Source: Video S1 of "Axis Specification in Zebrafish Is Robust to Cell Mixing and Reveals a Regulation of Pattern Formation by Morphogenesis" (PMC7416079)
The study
The authors cut all the embryonic cells off the yolk of early zebrafish embryos, before the yolk syncytial layer (an extra-embryonic source of signals) forms, and culture them to ask how cells shape and pattern themselves without continued signals from the yolk.

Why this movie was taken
It is part of the basic description of whole-embryo explants made at the 256-cell stage and kept at 28°C in L15 medium with 3% serum. Two time lapses of different explants play one after the other. First, bright-field only, starting 1 h post culture (hpc). Second, bright-field plus green, starting at 4 hpc, from a Tbx16::GFP embryo; green reports tbx16 reporter activity, used as a mesoderm marker. Widefield microscope, 10X objective, one image per 10 min; some movie frames are repeats. Explants float freely in narrow agarose wells, so they may drift or turn. No drug treatment is stated. Scale and end times are not given.

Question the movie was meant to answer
How does the outline of an explant behave over hours in culture, and where and when, if at all, does the green reporter appear?

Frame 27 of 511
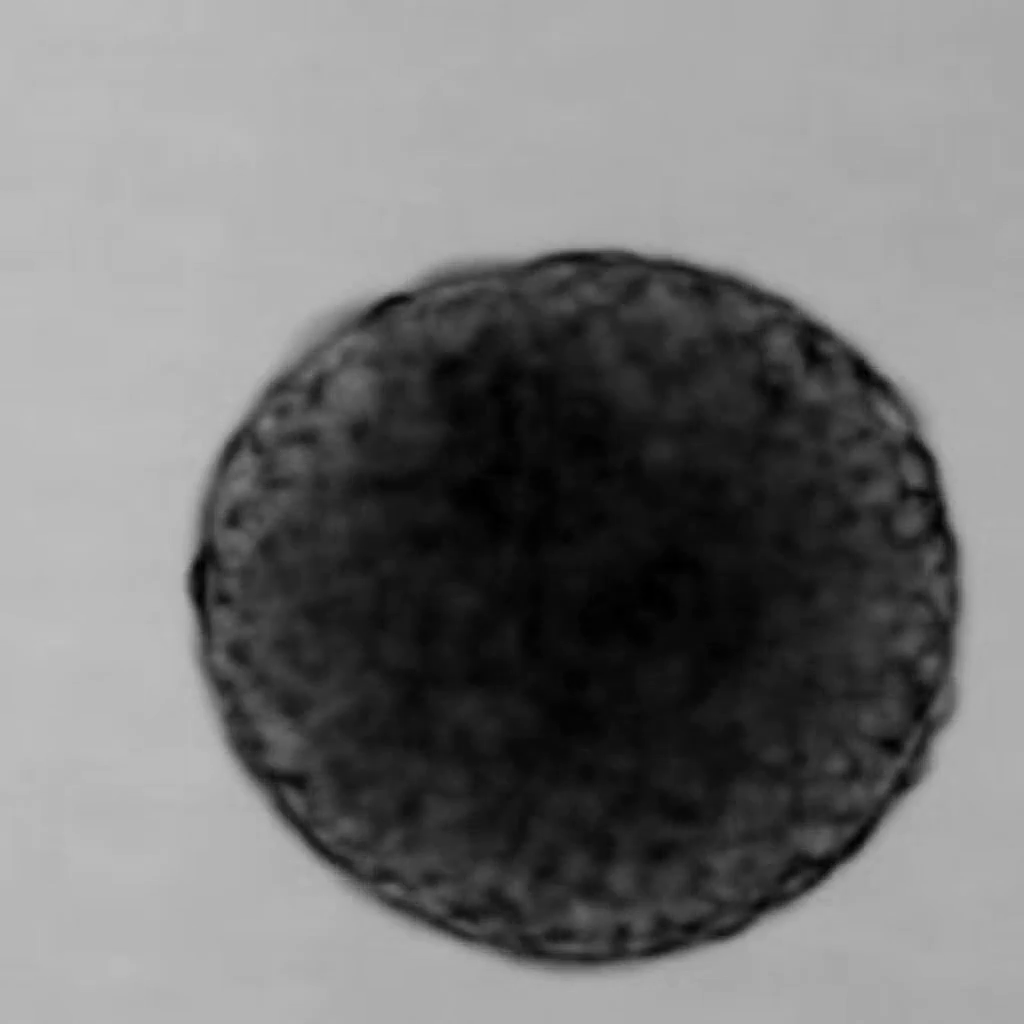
The explant is a ball of embryonic blastoderm cells cut away from their yolk, and it has already closed into a compact, nearly spherical mass. In the intact embryo, a thin epithelium, the enveloping layer, covers loosely adherent deep cells. The yolk syncytial layer beneath forms shortly after the 256-cell stage and supplies Nodal signals that help induce mesendoderm at the margin, while maternal dorsal determinants have already begun to bias one side. Gastrulation movements then converge and extend the body axis against the yolk. Removing the yolk before that layer forms tests whether inherited cues and cell-cell signalling are enough to break symmetry, elongate and specify mesoderm.

Here, early in the bright-field culture, no axis is evident: the outline is smoothly convex and only slightly out of round, with no lasting wound edge visible. A thin, continuous boundary encloses the mass, probably an enveloping-layer-like epithelium that has sealed over the cut, and surface tension and cell adhesion would favour this rounding. Rounded cells can be made out just inside the rim, whereas the centre is opaque because many cell layers scatter the light. A round outline does not exclude hidden molecular asymmetry, and this first explant carries no tbx16 readout to reveal it.

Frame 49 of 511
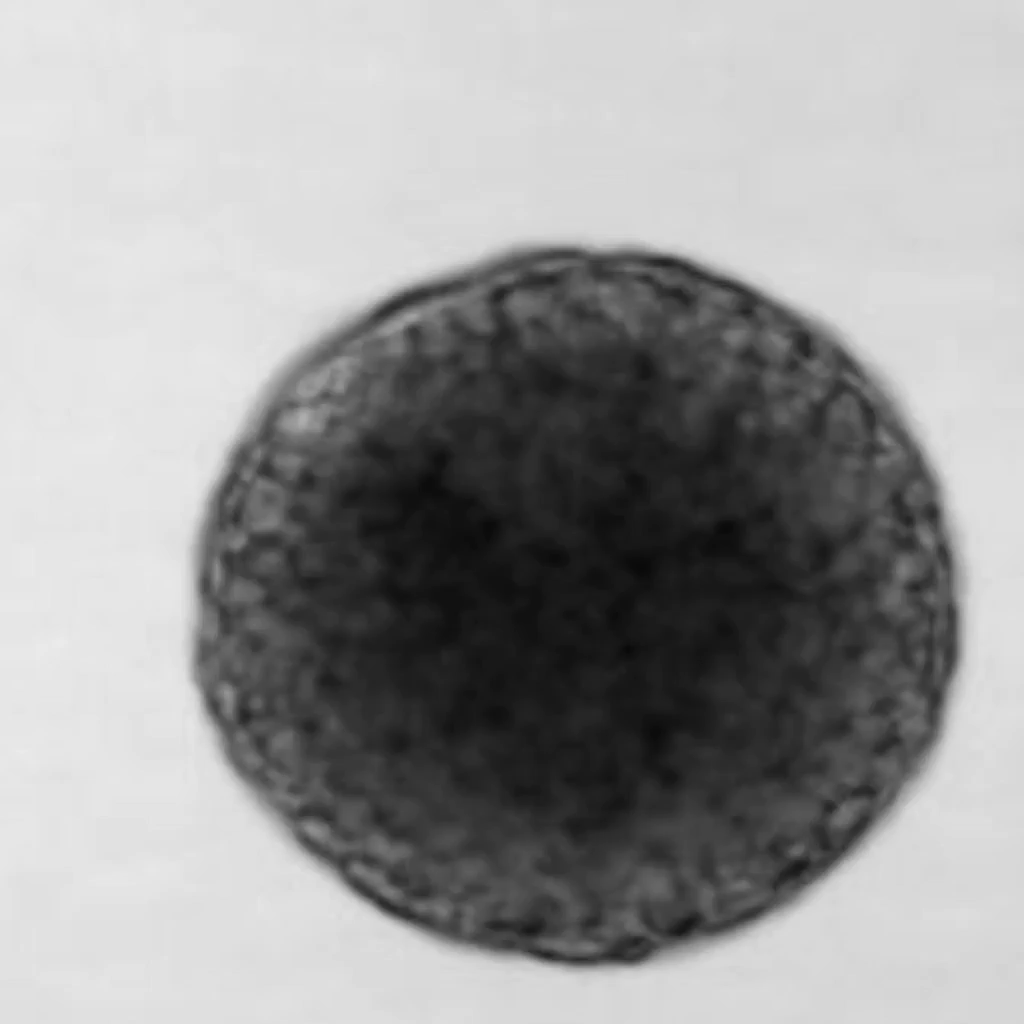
The explant holds its rounded shape and overall size, so no elongation axis has appeared yet. The cells beneath its surface are not static, though: the pattern of rounded cells along the rim keeps changing while the outline barely moves. Deep cells are probably shifting past one another and dividing, since in intact embryos they become motile after the mid-blastula transition, but slow turning of the free-floating explant could also bring different cells into view.

A thin outer line now stands apart from the packed cells along parts of the rim, which fits the covering epithelium suggested earlier. One small bulge, about a cell across, rose from the surface and was gone by the end, so it is not the start of an extension. Constant overall size would be expected if the cells are cleaving without growth. The paler interior mostly follows brighter illumination, so it is not evidence of thinning or a cavity.

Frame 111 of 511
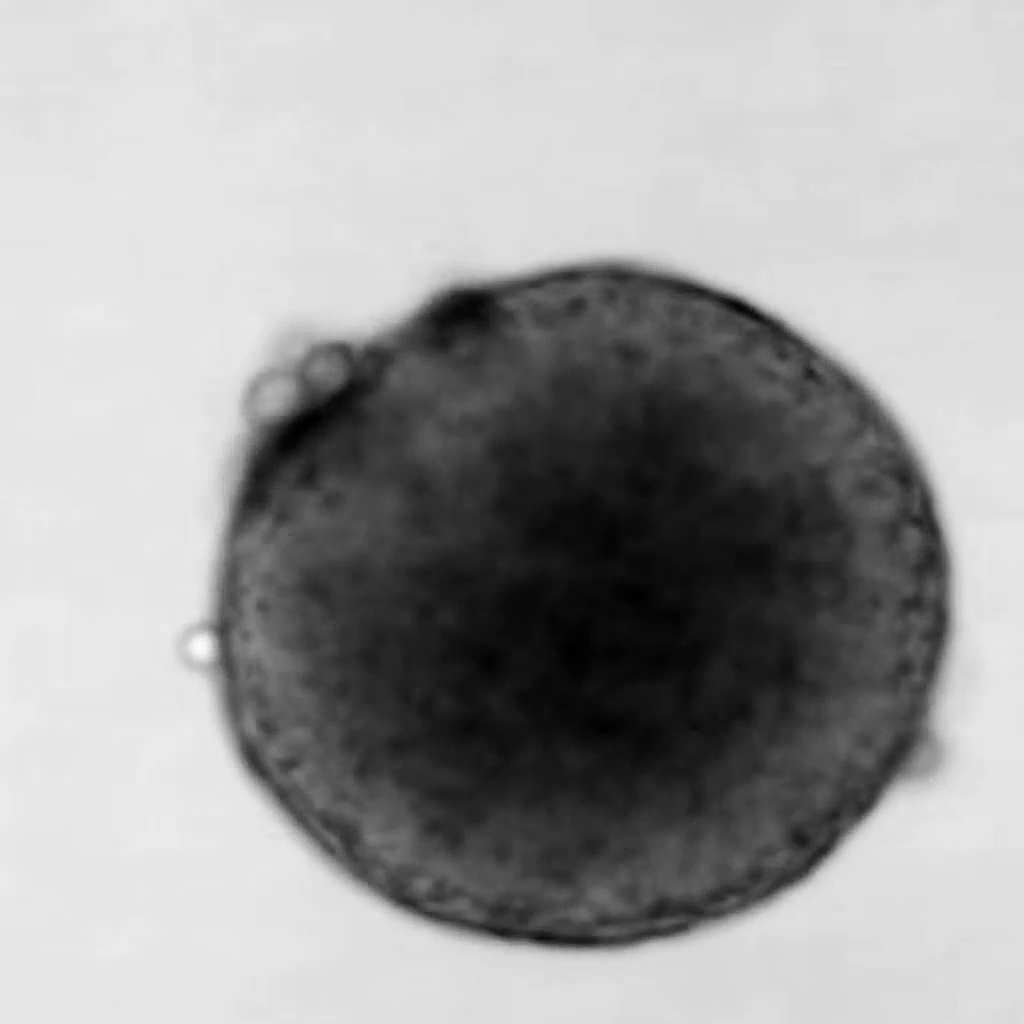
The explant is still round, but its covering layer fails on one side. Small round bodies appear there first. The outer layer then lifts off the cells beneath over a broad arc, balloons into a large, thin-walled clear bubble and collapses, spilling a ragged cluster of cells. The collapse takes only a few frames, and the explant's projected area drops by about 4% with it, leaving a flattened, dense patch with rounded bodies attached. Fluid pressing under a weak stretch of the layer, perhaps where the cut edge closed last, could make it rupture, and damaged or poorly attached cells are probably extruded through the gap. The explant also shifts at this moment, so a changed view may add to the contraction. The earlier suggestion of a fully sealed covering is therefore less secure on this side.

Elsewhere the boundary becomes smoother and tighter, and the cells beneath it look finer and harder to separate. Continued division and stronger cohesion under a taut epithelium would explain this, although focus may contribute. This local asymmetry is not yet axis elongation, and bright-field cannot tell whether the patch relates to future mesoderm.

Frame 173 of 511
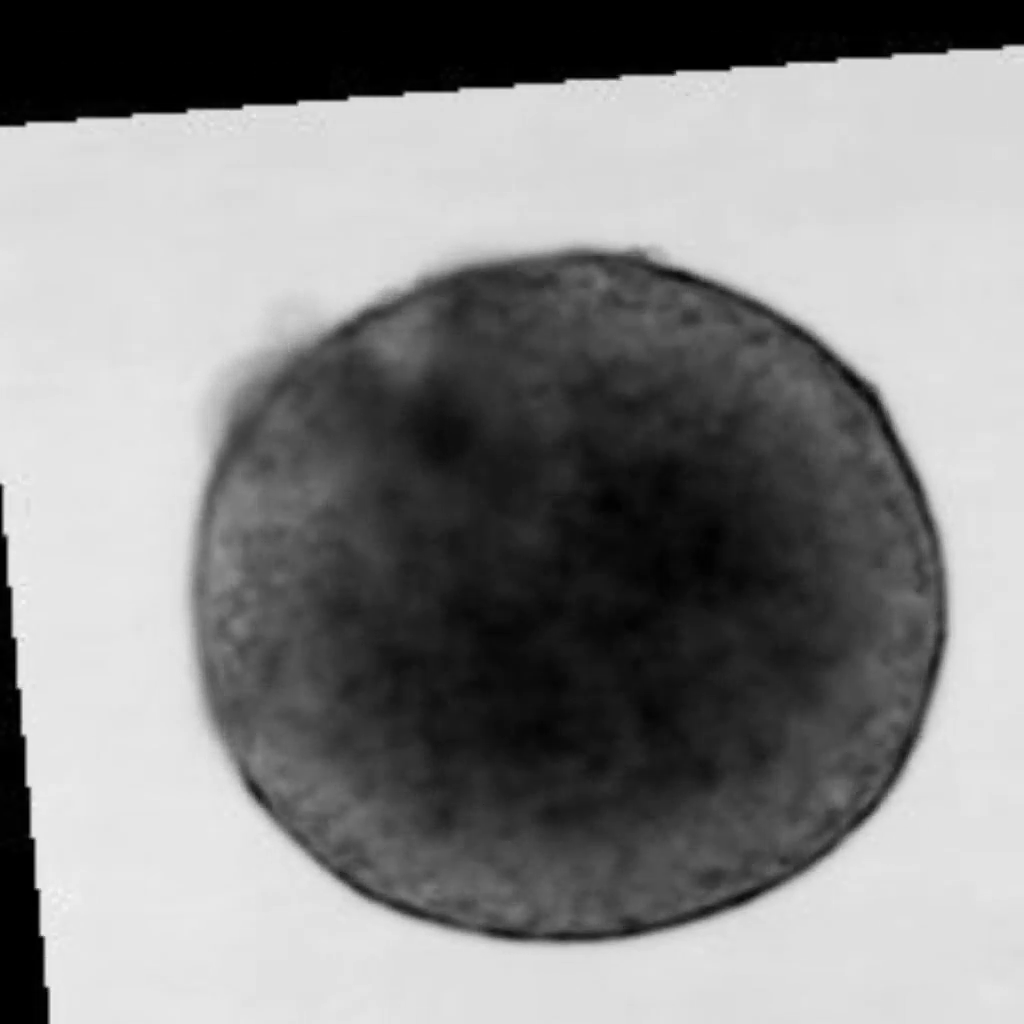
The explant keeps its integrity and stays nearly round: its faint ovalness does not change, while its projected area regains about 4%, so no extension has formed. The ragged, dense patch moves off the profile and comes to lie well inside it, while a smooth, intact rim takes its place. Much of this happens in a few frames as the whole image field also turns, so rolling of the free-floating explant, carrying the patch onto its upper or lower face, is the simplest explanation. Covering cells could instead have closed over the patch, and bright-field cannot separate the two. Either way, the weak spot stayed local and did not spread into general breakdown.

The loose rounded bodies shift, blur and largely disappear from view. By the end, though, a new translucent, blurred swelling and a faint body stand at the rim on the same side, so the weak side is probably still blebbing or shedding. The interior now looks patchier, with a paler zone near the dense patch, perhaps from uneven cell packing, though a changed viewing angle would do the same. The blurred shoulder could be early symmetry breaking, but only continued growth in one direction would establish it.

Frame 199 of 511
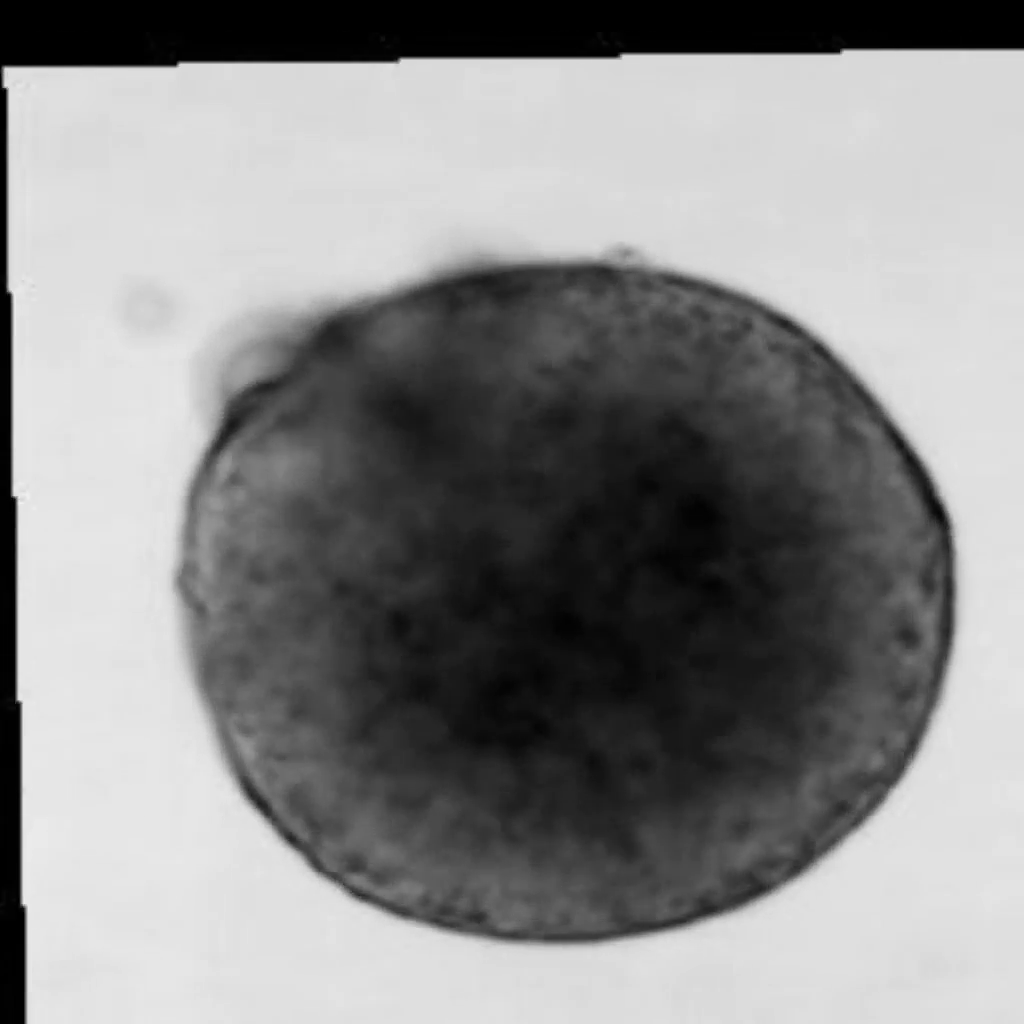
The explant is becoming gradually more oval: it lengthens by about 3% along one axis while its width hardly changes, with no sudden step. This adds to the faint ovalness seen before, so early symmetry breaking is now somewhat more plausible. Redistribution of cohesive deep cells under the covering epithelium could produce it, but so could slow tilting of an explant that was never a perfect sphere. There is still no distinct protrusion.

The weak side remains active. The blurred shoulder there resolves into a translucent, thin-walled bulge over a flattened, dark, creased stretch of surface, while a small round body separates from the explant and stays nearby. Blebbing or extrusion of poorly attached cells probably continues, although a bulge rolling into profile would look similar. Being pale and lying oblique to the long axis, it looks unlike a solid tissue extension. The rest of the rim stays continuous, so damage remains local.

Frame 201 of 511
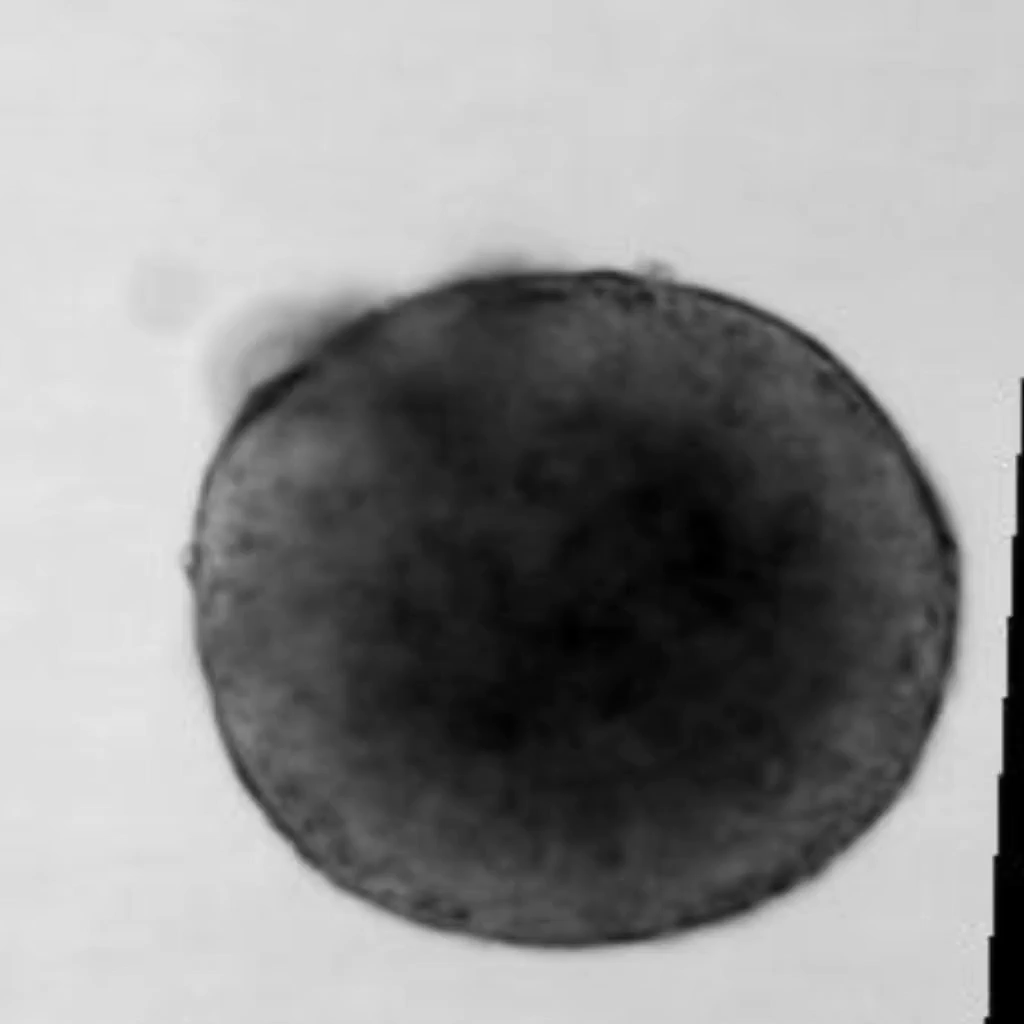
The explant holds its slightly oval shape over this step, with no measurable further lengthening or narrowing. The image field and illumination jump between these frames, so a pause in the recording is possible, but it was probably short: the shed body and a small bump on the rim keep their places. Any reshaping of the cell mass is too slow to see here, as expected if many cohesive deep cells must rearrange gradually beneath a covering layer. The step neither strengthens nor weakens the case for early symmetry breaking.

The weak side changes only subtly. Its thin-walled bulge persists, though so short a stretch cannot tell a long-lived bleb from an extruded cell. The creased surface beneath it evens out into a smoother dark band, perhaps as the covering cells pull taut, though a small tilt or focus change could do the same. The shed body stays close by but blurs as it leaves focus. The darker interior follows dimmer illumination, so it is not evidence of compaction.

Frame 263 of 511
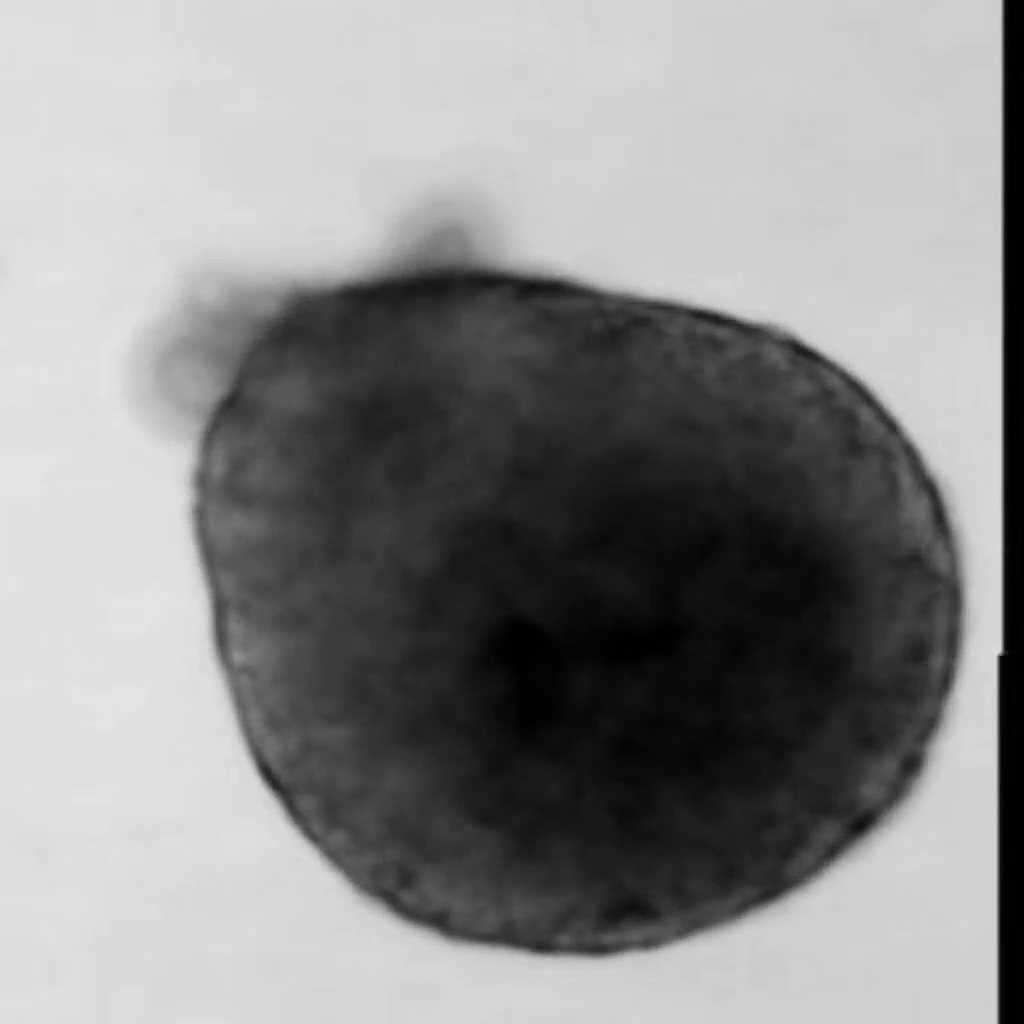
The explant is breaking symmetry more convincingly: its near-oval outline becomes pear-shaped, with a blunter, narrower end on the weak side. The long axis swings by about 20 degrees toward that side, so the earlier faint ovalness did not simply mark the axis now forming. The flanks bordering that end gradually flatten and draw in while its solid rim moves slightly outward, so tissue is probably being redistributed rather than simply expelled. The tapered end stays paler and the opaque core lies toward the opposite, rounder side, consistent with a thinner and a thicker region. Convergence and intercalation of deep cells could drive this, as in gastrulating embryos, but individual rearrangements are not resolved. Local surface tension or slow tilting could contribute, although the weak side holding its position makes rolling alone less likely.

I earlier set the weak side apart from a tissue extension; its pale bulges are still distinct, but the cell mass beneath them is now tapering. Those bulges persist and one grows, while a small dark body appears beside a neighbouring flank, separates and disappears, so shedding continues. Whether the tapered end is mesodermal cannot be read here.

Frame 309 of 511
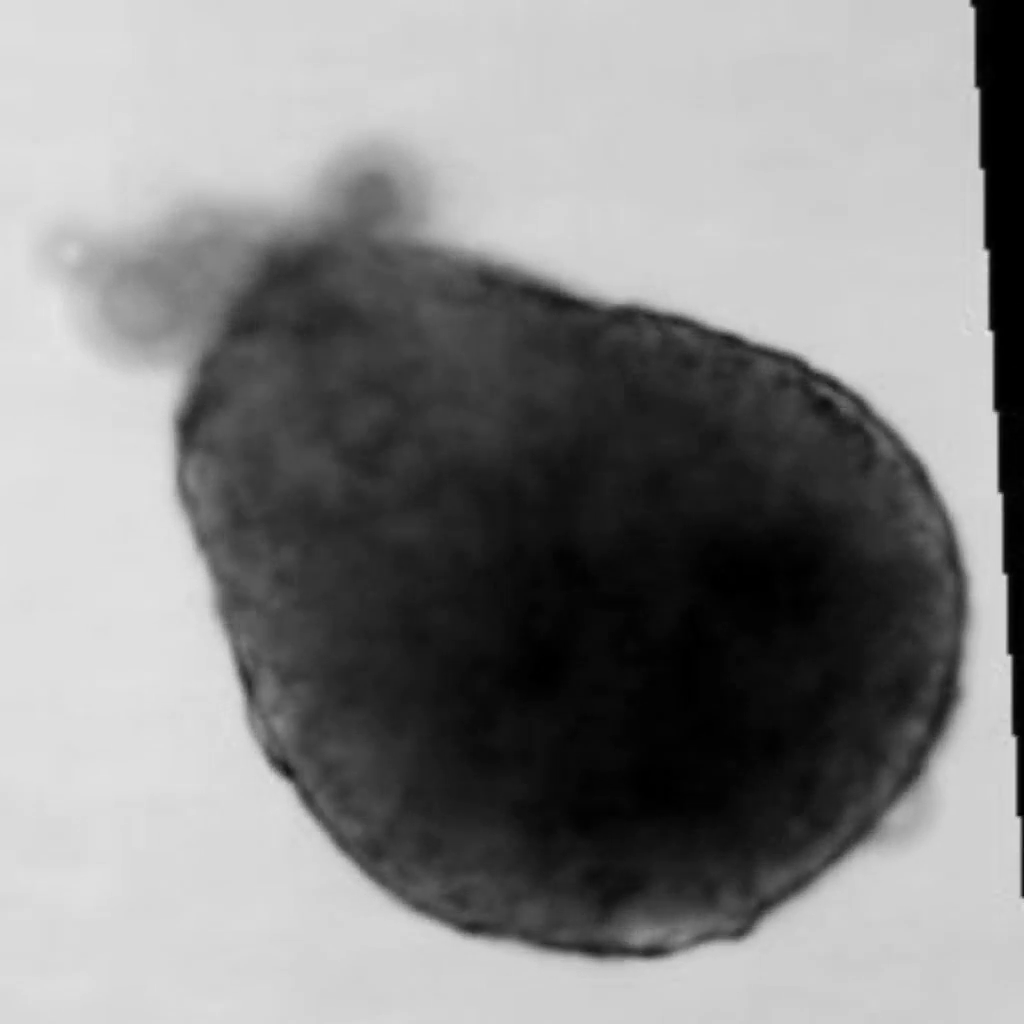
The explant is now elongating in a sustained, directional way: its narrow end advances gradually on the same side, and the mass goes from a blunt pear to a more clearly tapered one. The flanks behind that end straighten and begin to dip slightly inward. A passive cohesive drop would tend to round up, so this shape suggests regional differences in cell movement, adhesion or surface tension. Deep cells probably intercalate and lengthen the narrow region. In other zebrafish explants, such extension depends on Nodal-driven convergence and extension, but neither cell behaviours nor signals are visible here. The steady taper also makes tilting a weaker explanation.

The opaque core stays in the rounder region, which keeps its bulk. Fine creases and steps along the flanks may mean the covering epithelium is being bent as the tissue beneath narrows. The pale bulges ride outward with the tip, and one rounds up on a narrow base, so blebbing or extrusion accompanies the extension. A faint body also appears beside the rounder end, so shedding is not confined to the tip.

